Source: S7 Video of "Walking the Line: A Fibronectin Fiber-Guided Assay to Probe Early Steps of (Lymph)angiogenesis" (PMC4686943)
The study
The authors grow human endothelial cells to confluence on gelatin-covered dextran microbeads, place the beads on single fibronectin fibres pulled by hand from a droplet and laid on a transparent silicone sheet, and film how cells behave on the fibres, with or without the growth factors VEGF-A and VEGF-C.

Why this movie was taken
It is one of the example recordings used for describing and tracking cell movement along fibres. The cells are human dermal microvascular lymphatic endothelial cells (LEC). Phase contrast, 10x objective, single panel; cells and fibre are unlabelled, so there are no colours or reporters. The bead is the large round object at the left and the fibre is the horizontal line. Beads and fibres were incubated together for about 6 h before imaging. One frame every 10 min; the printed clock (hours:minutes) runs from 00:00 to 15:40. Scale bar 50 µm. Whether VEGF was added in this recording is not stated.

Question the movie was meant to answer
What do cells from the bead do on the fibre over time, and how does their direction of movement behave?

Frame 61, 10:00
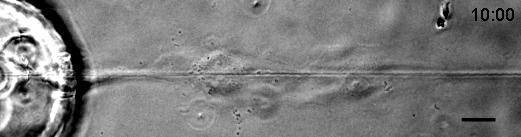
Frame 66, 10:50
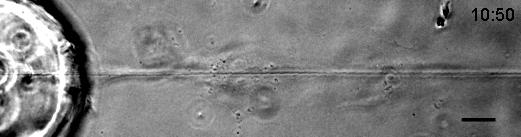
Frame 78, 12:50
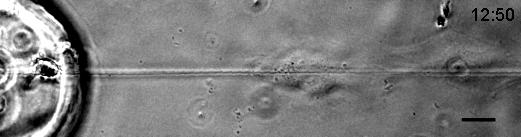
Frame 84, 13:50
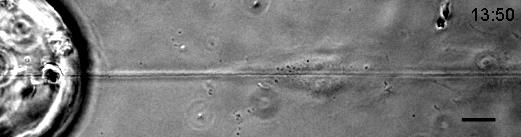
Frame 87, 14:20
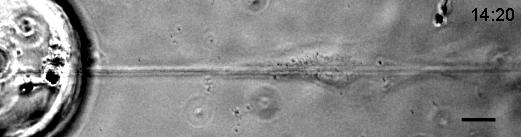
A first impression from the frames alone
The trailing body surges forward as the thick base at the bead disappears. Seen: between 11:30 and 12:00, while the inward-curved base at the bead is thick, the trailing body's granules advance only about 5-10 µm, although the particle at its front advances more. Between 12:00 and 12:30 the base vanishes (12:20-12:30), the granules move roughly 40 µm, and a dark tapered rear appears. The notes averaged this two-hour period and so missed the timing. Established: in migrating cells, loss of rear adhesion often allows the body to jump forward. Inference: the base may have been a tether from the trailing cell to the bead, or to a cell still on it, that stored tension; it need not have been a separate cell failing to leave. Against this, the earlier thinning at 09:10 produced no surge, and some granules may be debris on the substrate.

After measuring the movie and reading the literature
No forward jump when bead strand lets go
In the one clear event, a thick strand at the bead vanished within ten minutes, but bare fibre already separated it from the cells ahead, whose speed-up had begun some 40 minutes earlier, so the film does not show them springing free of a tether.

The claim is that lymphatic endothelial cells on a fibronectin fibre were held by a thick strand at the bead and jumped forward when it let go. The decisive tests, cutting the strand and labelling membranes, cannot be done on this film. What can be tested is timing and continuity, in one event, and both go against the claim.

The strand is real and is lost abruptly: thick at 12:20, gone at 12:30. The cells were indeed faster in 12:00-12:30 (about 31 µm for the granules) than in the half hour before (16-23 µm), but some 22 µm of that came while the strand was still there. In none of four tracked markers was the interval of loss the one with the largest step. The trailing nucleus sped up at 11:40, some 40 minutes before the loss, which meets the first reader's own condition for refutation. Granules and nucleus then slowed. The front particle did not slow at once, and took its largest step at 12:40-12:50. Across the movie the half hour ranks only 7th-11th of 37 windows, and the paper's S6 Fig shows such step speeds to be ordinary. The tapered rear is already there at 12:20.

Nor was the strand visibly joined to the cells. Over 91 µm of fibre between them, brightness matched bare fibre from 11:20, while the same measure registered cell material there an hour earlier and the strand itself throughout. A tether too thin to see remains possible.

In the frame where the strand is missing, a crumpled bright body appears on the bead where the fibre meets it, and stays. The likely reading is that another cell, still on the bead, lost its hold and contracted. That this body owned the strand is inferred; a settling clump is not excluded.

Two findings sit less easily. Rear and strand had touched earlier, so contact was lost shortly before the faster phase. And in the HUVEC S3 movie a cluster stepped forward in the interval of strand loss, though it looks dying and stepped almost as far with the strand intact. S1 shows no obvious jump by eye. None of four movies opened gives a clear repeat.

The paper reports changing cell spacing and suggests pulling between cells but does not discuss the strand. Tension release at separation is established in haemocytes. This recording adds nothing to that, and I judge the event ordinary.

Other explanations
1. Tether to the bead stores tension and releases a jump (first reader): about 7%. For: the fast phase and loss fall within the same hour; the S3 step coincides with strand loss; the front particle's largest step is at 77->78. Against: largest step at the loss in 0 of 4 markers, nucleus acceleration at 11:40, granules slow afterwards, bare fibre between.
2. The trailing cell's own rear retracted during 11:40-12:30, independently of the strand. This explains the speed-up and is compatible with the best explanation; about 50%. For: nucleus 6-10 px per frame, rear granules moving, tapered tail at 12:20. Against: steps are within the usual range of this movie and of the paper's S6 Fig.
3. A floating clump settled on the bead by chance at frame 76: about 12%. For: debris often drifts through. Against: it appears where the fibre meets the bead in the same frame, and stays.
4. Drift or focus artefact: under 2%. Fixed debris is stable through frame 84.

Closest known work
PMC4686943 (opened): same assay; changing spacing and inferred pulling between cells; does not treat strand loss.
PMC4398973 (opened): nearest for the mechanism. Drosophila haemocytes build tension at contact; laser release of it moves the cell body away from the cut. Here there is no cut, no labelled actin, 10 min sampling and no visible contact at the time, so nothing of that mechanism is shown anew.
PMC10881163 (abstract only): abrupt retraction of a narrow trailing edge in fibroblasts.
PMC3523968 (abstract only): model of rear detachment in walking locomotion.
Six searches found no paper on this exact event. What is left as new: nothing established.

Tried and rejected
Template tracking of the left granule failed after frame 75 and was replaced by seeded sub-pixel tracking checked on strips. By-eye positions from a check favoured a step at the loss for two markers and were superseded by checks. Row-minimum kymographs were unreadable. The 78->79 patch step was dropped because patch sizes disagree. The base measure after frame 86 is contaminated by drift and focus. The S3 cluster is ambiguous and counted neither for nor against firmly.

